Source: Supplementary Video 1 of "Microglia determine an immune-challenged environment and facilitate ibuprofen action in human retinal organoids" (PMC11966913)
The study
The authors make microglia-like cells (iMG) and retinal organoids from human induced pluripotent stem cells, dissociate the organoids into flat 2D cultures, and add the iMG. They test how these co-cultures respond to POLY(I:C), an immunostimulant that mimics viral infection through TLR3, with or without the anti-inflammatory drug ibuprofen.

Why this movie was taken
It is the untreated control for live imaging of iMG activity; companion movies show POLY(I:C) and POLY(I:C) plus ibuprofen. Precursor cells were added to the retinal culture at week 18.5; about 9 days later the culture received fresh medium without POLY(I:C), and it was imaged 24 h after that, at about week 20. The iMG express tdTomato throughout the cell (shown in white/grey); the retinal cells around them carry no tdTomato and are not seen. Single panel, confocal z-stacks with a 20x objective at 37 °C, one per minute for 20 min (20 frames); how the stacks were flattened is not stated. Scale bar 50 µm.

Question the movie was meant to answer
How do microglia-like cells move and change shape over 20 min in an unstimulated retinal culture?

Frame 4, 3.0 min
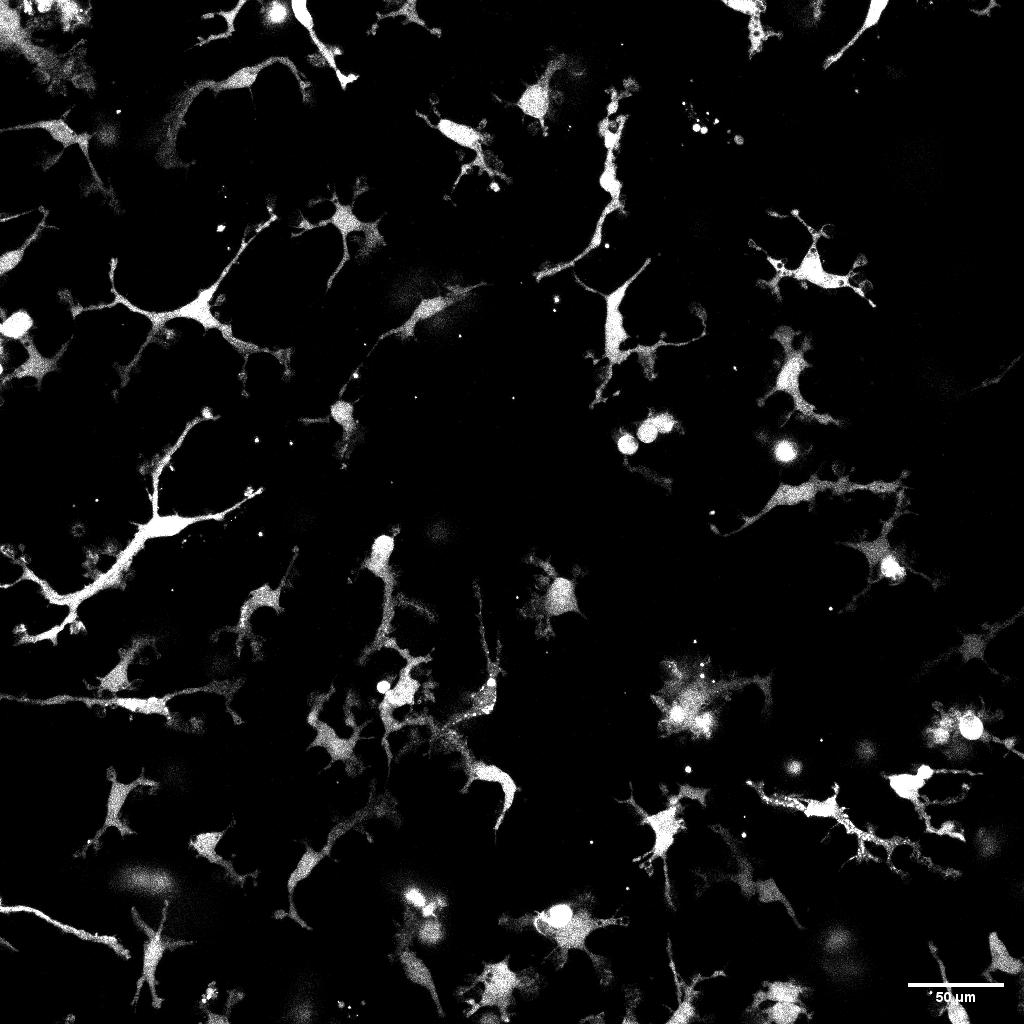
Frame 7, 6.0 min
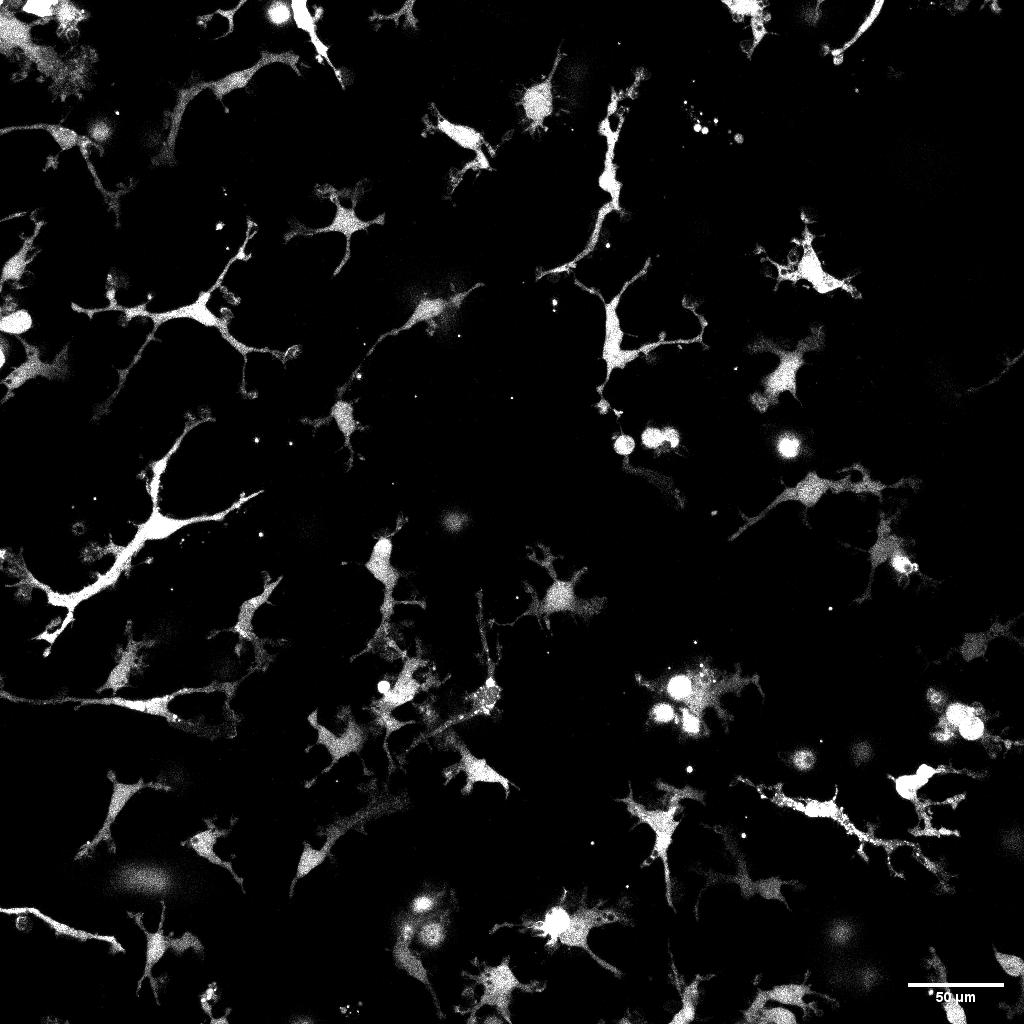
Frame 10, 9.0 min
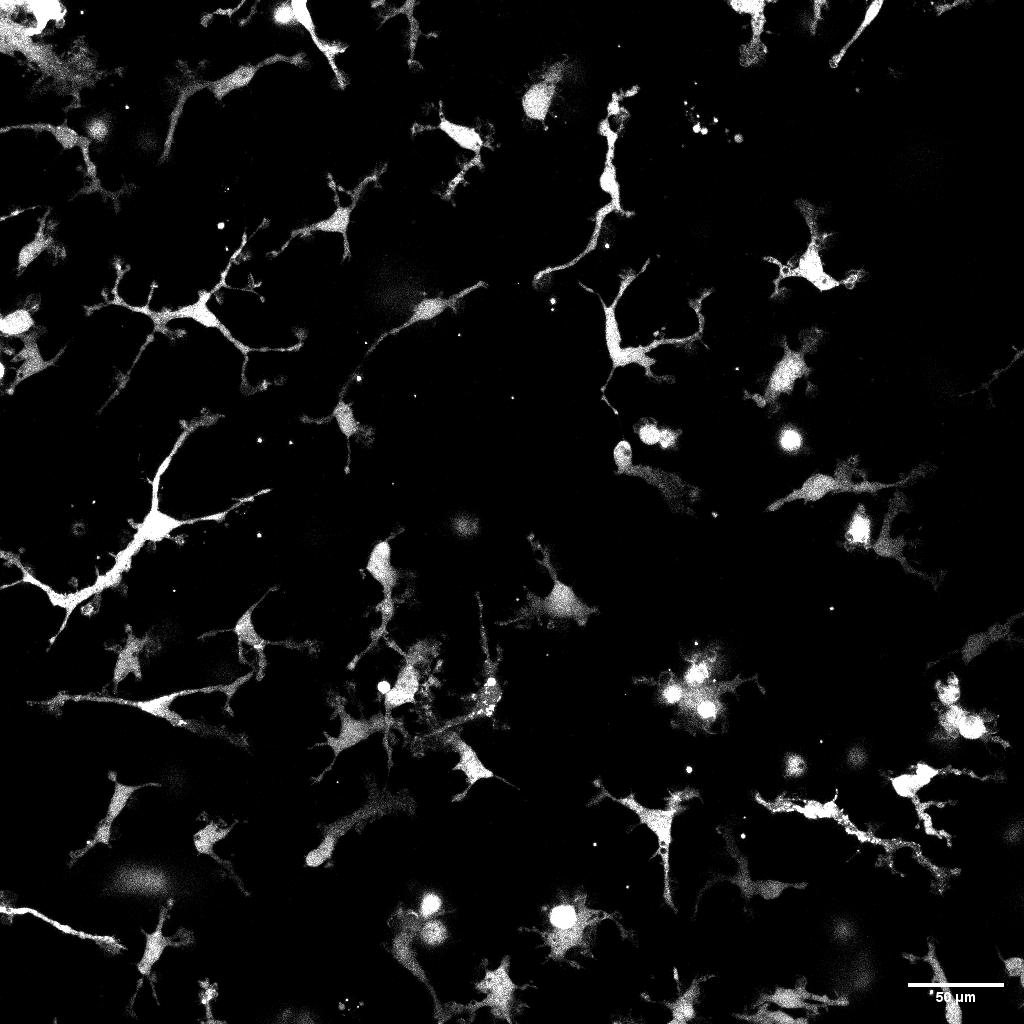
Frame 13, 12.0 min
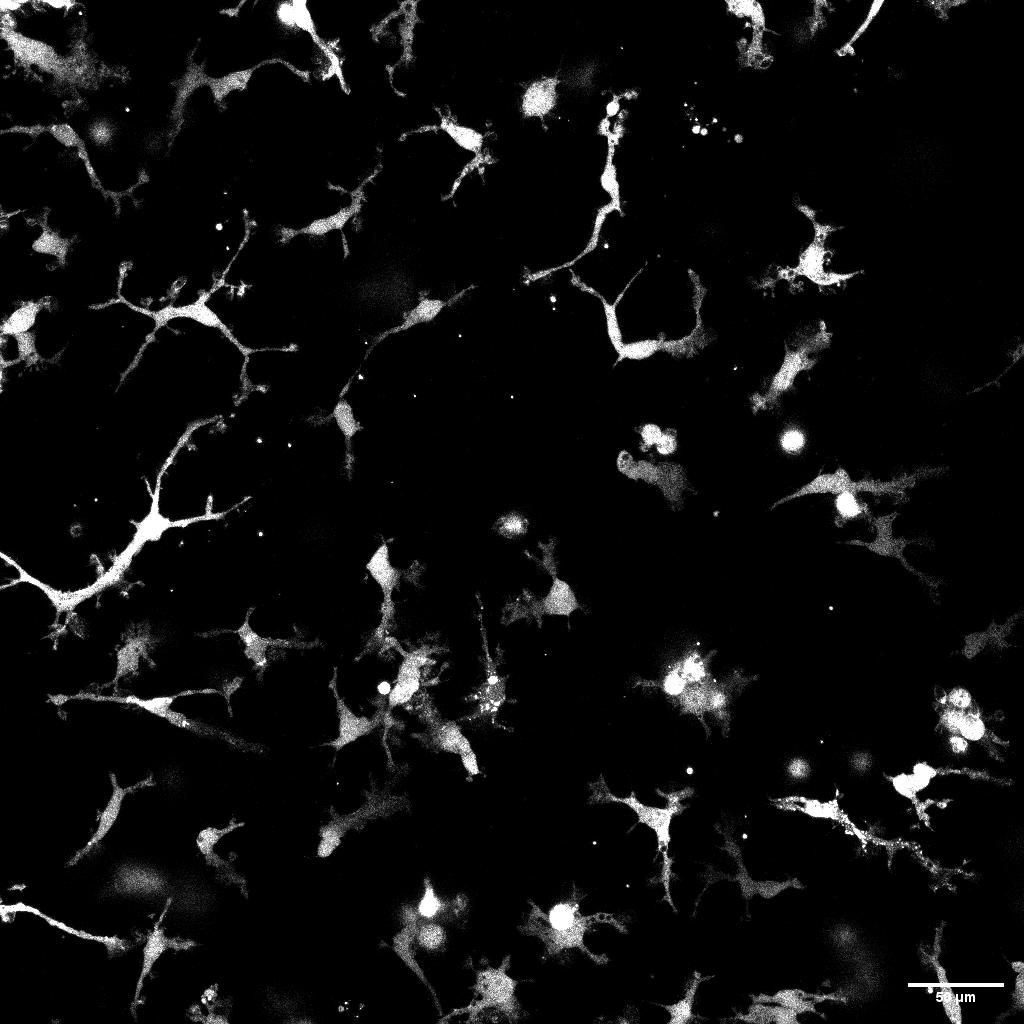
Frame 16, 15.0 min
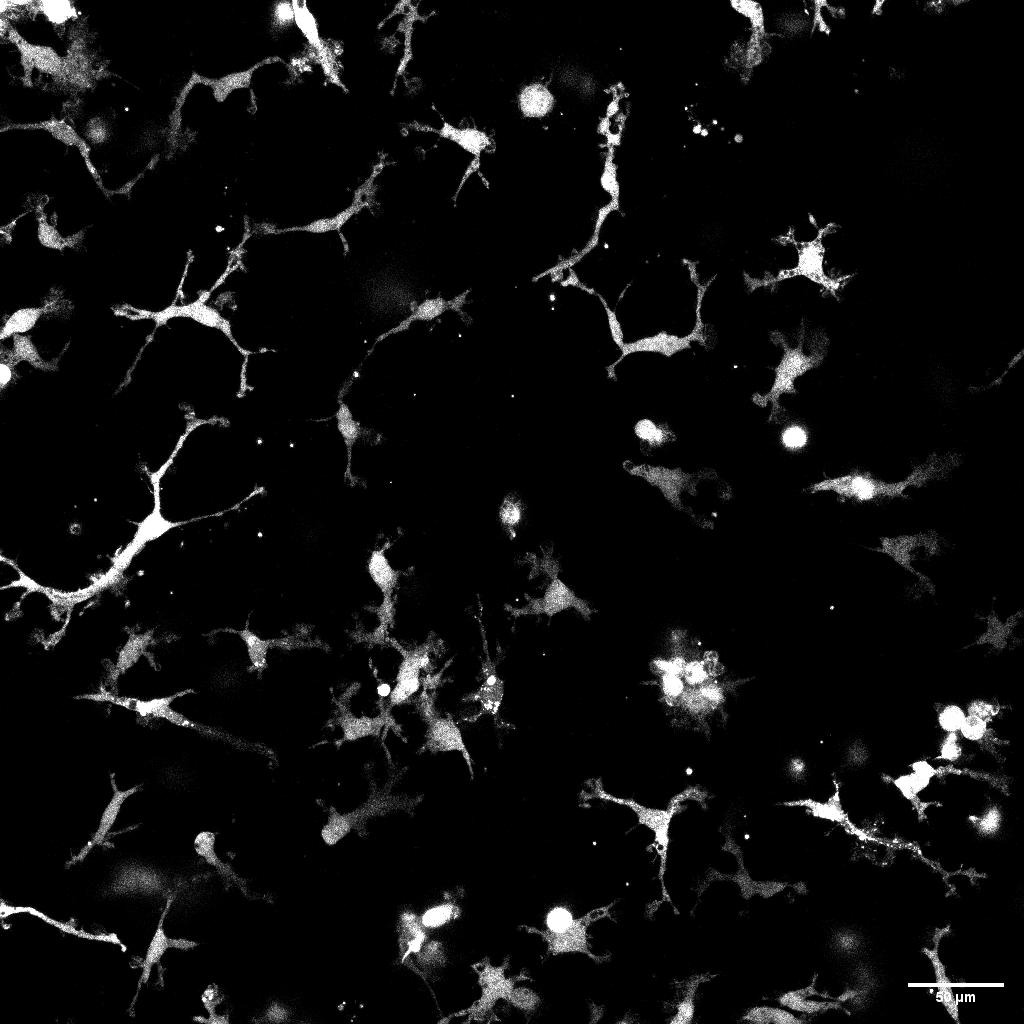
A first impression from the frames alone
A rounded iMG starts spreading within about a minute of being touched by a neighbour's thread. Seen: the branched cell's thread reaches the smooth sphere by about 6 min. At 7 min the sphere turns pear-shaped, and by 10 min the thread has gone while the sphere empties into a broad sheet. The dim process existed earlier but lengthened only slowly, and the row's two untouched spheres never spread into arms. Inference: contact, a local secreted cue or a mechanical tug may trigger spreading of a dormant rounded cell. This is one event, so coincidence is fully possible.

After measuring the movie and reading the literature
Touched round microglia drains into existing arm
In one human microglia-like cell, a round body emptied into an arm it was already extending, two to five minutes after a neighbour's thin thread seemed to reach it, but four other round cells that looked touched stayed round, so the touch cannot be called the trigger.

Cultured microglia switch between round and spread shapes. Does a neighbour's touch throw the switch? The tests that would decide it, depth sections, two colours and many events against time-shifted controls, cannot be run here, and the counts available do not favour it.

The event is real, in one cell. A smooth body about 10.5 µm wide lies below a branched cell in the control movie. A very faint bridge joins it to the neighbour's thread at frames 6-9, the body becomes pear-shaped at frame 8 and has drained into a broad sheet by frames 11-12, when the thread has withdrawn. Drift is under a pixel.

But the cell was not dormant. Its process was there at frame 1 and reached from about 24 to 44 µm before the body changed. After the bridge, at thresholds that capture the dim tip, the tip stalled over frames 7-13 and advanced later; the body moved in, away from the thread. Process first, body second is an ordinary order of migration, shown mechanically in neurons. The cell also had an upward spike at frames 1-3, so the bridge may be partly its own fibre.

Some measurements cut the other way. Area gain steepened from 94 to 343 px/min 1-2 frames after the bridge, the early rise vanishes at high thresholds, the tip stall is not seen at thresholds 16-20, and the two unbridged spheres stayed round.

Counting by eye, 1 of 5 touched-looking round bodies spread; four did not. A sixth, linked from frame 1, put out arms but its start is unseen. Of four without a neighbour's thread, three stayed round and one partly elongated. Contact is therefore not sufficient; whether it matters for a cell already holding a process is untested.

As the bridge broke, the neighbour's arm retreated 24 µm in 2 min and the body's top edge receded. That resembles the parting seen in hemocyte collisions and the contact repulsion proposed for retinal microglia, the nearest paper. What is left as new is one minute-scale sequence in a human iMG, without proof of cause.

The source paper reports surveillance index, area, and branch measures, not this.

Verdict: most likely body translocation already under way (about 65%, inference). A contact-timed, repulsion-like step remains possible, about 7% as a new finding.

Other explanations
1. Contact triggers or gates body movement in a cell that already has a process (about 15%). For: timing; excluded cell (342,410) is compatible. Against: 4 of 5 touched-looking bodies stayed round; growth began earlier; own spike. Untested.
2. Bridge is the cell's own rear fibre or a shared adhesion; both partners recoil when it breaks (about 35% as a description of the bridge; overlaps the main reading). For: spike at frames 1-3; body top held at y 433-436 until frame 9 then recedes; neighbour arm retreats 24 µm at frames 10-12. Against: the bead at y about 412-415 is continuous with the neighbour's arm.
3. Thread passes at another depth, no contact (about 20%, overlapping). Cannot be excluded in a flattened stack.
4. Tug pulls the cell open (about 3%). Against: motion is away from the thread; a pull resisted by adhesion is not fully excluded.
5. Cytoplasm transfer (under 3%): total rises 100 to 150 thousand units, expected when a saturated body thins.
6. Imaging artefact (under 2%): drift check clean.

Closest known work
Nearest: PMC8608893 (opened in passages): mouse retinal microglia; modelling from measured parameters says direct contact repulsion matters most for spacing, and tracked pairs move apart after approaching. Same: microglia part after contact. Differs: explants over hours; no rounded body or process emptying. Left as new: only the minute-scale sequence in one human iMG, unproved as causal.
PMC4398973 (opened): fly hemocytes couple, build tension, separate and retract together within minutes. Similar parting; differs in actin imaging and many collisions.
PMC11790904 (opened): neurons, leading process extension raises tension and starts somal translocation. Same order; different cell and scale.
PMC3853476 (opened): primary microglia go roundish to stretched in channels without applied gradient; contact not scored, 30-min frames.
PMC8527836 (opened): thin microglia-microglia connections, some in untreated cells, carry cargo; no spreading trigger.
Searches 16, 17, 23-25, 31, 32, 37 gave no report of touch-triggered microglial spreading (titles and abstracts only).

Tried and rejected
Drift and saturation check clean. Area at four thresholds: steep phase robust, early rise threshold-dependent. Tip reach at five thresholds: plateau at 6-12, not at 16-20; frames 1-3 contaminated. Automatic sphere detection gave too few clean tracks for contact-versus-control statistics. A 3-min area gain this large occurs in 3.3% of 488 overlapping windows, which include the event and bodies moving in, so it shows only that the gain is not unique. One cell rounded up after a neighbour's arm came near. Calcium movies not opened: they do not show iMG shape.

